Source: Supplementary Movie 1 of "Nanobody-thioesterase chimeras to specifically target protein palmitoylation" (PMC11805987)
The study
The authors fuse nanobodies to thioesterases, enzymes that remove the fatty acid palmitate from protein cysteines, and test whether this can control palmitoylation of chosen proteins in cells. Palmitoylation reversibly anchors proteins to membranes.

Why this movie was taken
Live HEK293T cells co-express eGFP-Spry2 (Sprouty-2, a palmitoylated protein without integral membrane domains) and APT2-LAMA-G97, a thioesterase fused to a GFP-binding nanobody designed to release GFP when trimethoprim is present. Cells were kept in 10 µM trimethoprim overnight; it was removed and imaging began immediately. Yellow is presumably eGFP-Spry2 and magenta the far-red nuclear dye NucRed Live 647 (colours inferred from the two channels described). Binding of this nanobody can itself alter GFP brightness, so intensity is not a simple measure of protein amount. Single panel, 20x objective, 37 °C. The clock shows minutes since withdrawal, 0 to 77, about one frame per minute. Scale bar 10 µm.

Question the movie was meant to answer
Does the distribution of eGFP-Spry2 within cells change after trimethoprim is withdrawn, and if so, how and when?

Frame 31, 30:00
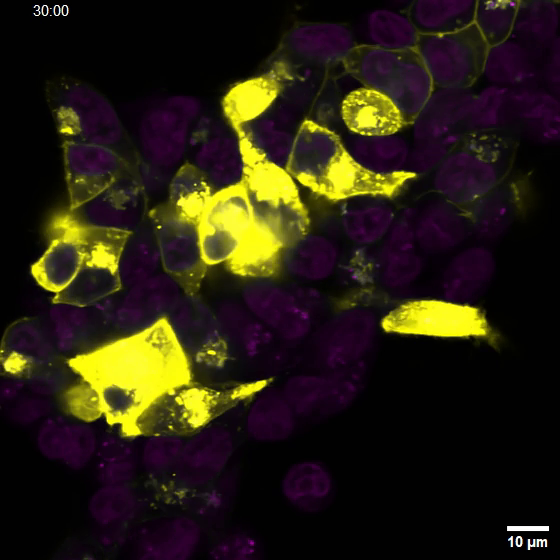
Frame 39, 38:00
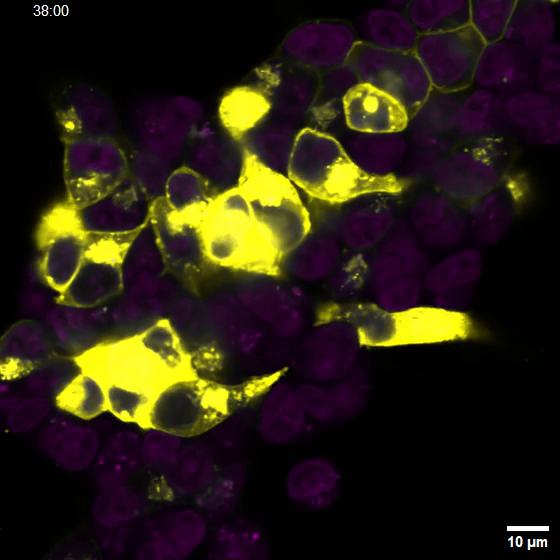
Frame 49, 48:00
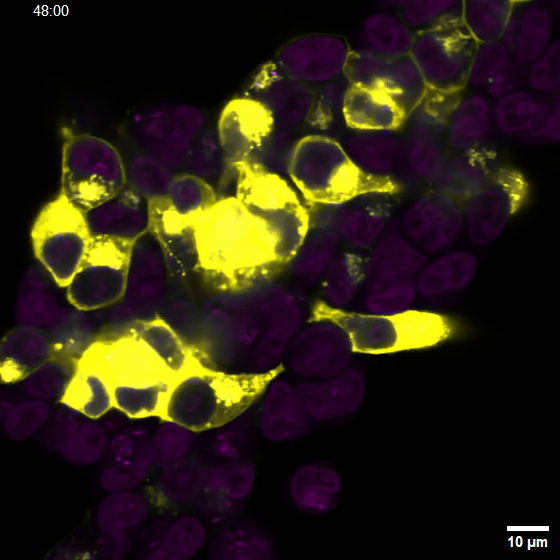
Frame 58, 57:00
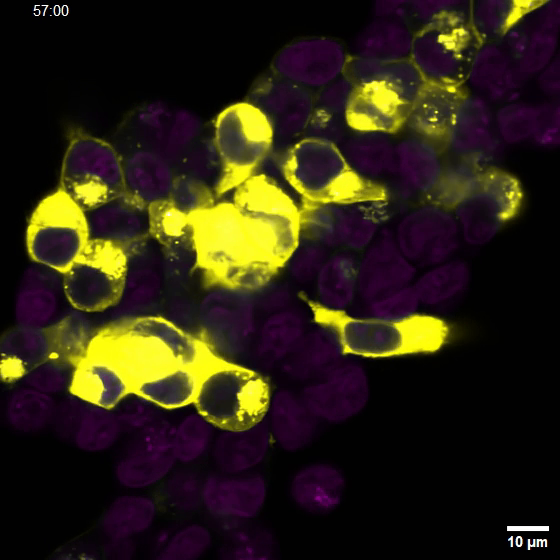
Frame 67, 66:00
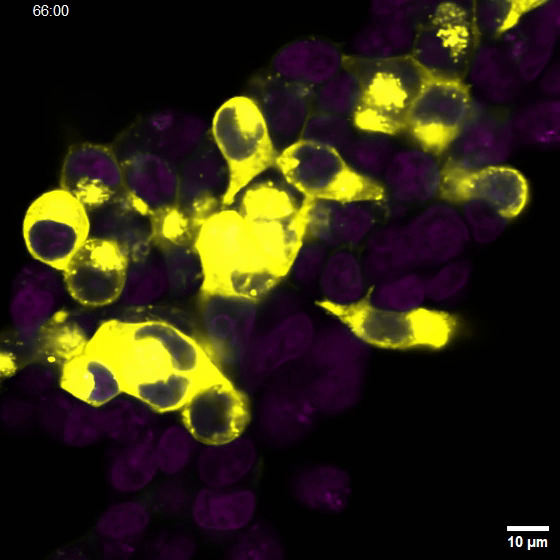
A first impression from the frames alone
Nuclei bend around dense eGFP-Spry2 masses in several cells. Frames: the summary describes curved nuclei only in the lower bright group, but the motif recurs. The rounded upper-right cell shows rim, dark zone and one central bright body at frames 34-40, and the body later lies off-centre. The small lower-left cell has a nuclear space that is C-shaped around a bright mass from about frame 40 to 78. Two nuclei in the lower group curve around one round saturated mass from about frame 60. The central group has a hooked dark space near frame 31. Knowledge: a Golgi-centrosome complex or an aggresome can indent a nucleus. Inference: one cause may act in strongly expressing cells, such as a Spry2-swollen Golgi or endosomal mass, or Spry2 crosslinked with the APT2-nanobody fusion. Overlapping cells or the section crossing a normal nuclear groove could mimic it. The masses in the lower group exist at frame 1, so the cause may precede withdrawal.

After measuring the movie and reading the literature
Bright overlap mimics bent nuclei; one looks notched
Of four places where nuclei seem to curve around bright masses, one is clearly a nucleus veiled by glare, two probably are but could not be settled, and one small cell does seem to have a shallowly notched nucleus.

Two things come first. Depth and cause could not be tested: there is no z-stack, organelle marker or control movie. And my bleed-through check went against a simple reading: in the one cell checked, a dense mass showed as much far-red signal as its nucleus.

Sprouty-2 tagged with GFP gathers beside the nucleus and here clips the display. The first reader saw dark spaces curving around bright masses in four places and suggested that a swollen Golgi or aggresome bends nuclei. The dark spaces are there in all four. But a dark space is where GFP is weak, not necessarily the nucleus; the nuclear dye can be read separately.

In one of four, the central group, the curve is overlap. The dye shows a smooth oval. It was visible along one line before yellow saturated there, and by frame 40, with yellow flat at its ceiling, its edge was unchanged. In the lower pair, dye under the mass equals that in the crescents (ratio 0.88-1.03), and together they form one disc. Overlap is probable, but signal persisting in the mass near the basal plane leaves bleed-through open. The upper body has nucleus-level signal, yet it also reads 40 at frame 25 against surroundings of 15-16, so this place is unresolved.

In one of four, the small corner cell, the mass excludes dye (28-37 against 55-67, frames 42-62). The nucleus looks bean-shaped, but shallowly: dye solidity is 0.90-0.95 at frames 40-46, and dye later extends under the yellow edge. I could not show that this exceeds non-expressing nuclei, because that control failed.

Curved dark spaces occur in one cell of each other movie. The dye test suggests overlap in Movie 2 and is uninformative in Movie 3. Focus moves to the basal surface and back, so shapes change with the section.

The paper reports only puncta becoming diffuse. Fig. 4B shows perinuclear masses even without nanobody, and a reviewer objected to saturation. A mass at frame 1 suggests withdrawal is not needed. The nearest paper opened shows huntingtin aggregates denting the lamin rim; all that could be new is Spry2 doing so, on one cell.

A single shared cause is therefore not supported. Overlap probably explains most of the four (about 0.6), with one plausible, ordinary notch. An unsaturated lamin-stained stack would decide.

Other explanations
True indentation by a Golgi/centrosome mass or aggresome: about 0.6 in the corner cell (1 of 4), about 0.15 as one cause shared by all four. For: dye drop in the corner mass. Against: shallow notch, one cell, no marker.
Bleed-through or dye uptake by dense masses, making real notches look filled: about 0.35 for lower and upper cells, about 0.1 for central. Direct support from 1 check cell and the upper body.
Ordinary lobed, grooved or multinucleate nuclei: about 0.35 contribution. The lower disc covers 4452-4989 px, about 18-19 µm across, with several bodies; folded-looking dye shapes also occur without visible yellow. The non-expressing control failed: solidity medians 0.87-0.92 are degraded by merged neighbours, and do not distinguish the corner nucleus.
Acute effect of withdrawal or APT2: about 0.03; a mass is present at frame 1, but no control was available.

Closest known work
Nearest: PMC2593798 (opened, passages): EGFP-huntingtin 103Q juxtanuclear aggregates focally distort the lamin B1 rim in CHO cells. Same shape idea; different protein, and with a lamin stain. Left as new: only that eGFP-Spry2 might do the same, seen as a shallow notch in 1 cell. PMC5144149 (opened, passages): overexpressed Cav1-GFP makes perinuclear vimentin-caged aggresomes in HEK-293T; no nuclear bending in the passages read. PMC3447744 (opened, passages): kidney-shaped nucleus around the HCMV assembly compartment, dynein dependent; viral. PMC7561473 and PMC11536049 (opened, passages): juxtanuclear aggresomes; no nuclear-shape result seen in passages.

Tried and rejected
Solidity of yellow dark spaces: regions leaked or split and the script stopped part-way; numbers not used except bay readings that went against me. Solidity of non-expressing nuclei: merged neighbours, unusable. NucRed masks of the central and upper cells merged or fragmented, not used. Central-frame-31 edge as proof: dropped, because it coincides with the onset of saturation. Movie 3 ROI test: dropped, bright puncta. Movie 2 left cell: fraction 0.63-0.68, but its dark space is not clearly notched, so not counted. Basal-plane test of the lower mass: did not separate dye from bleed-through.

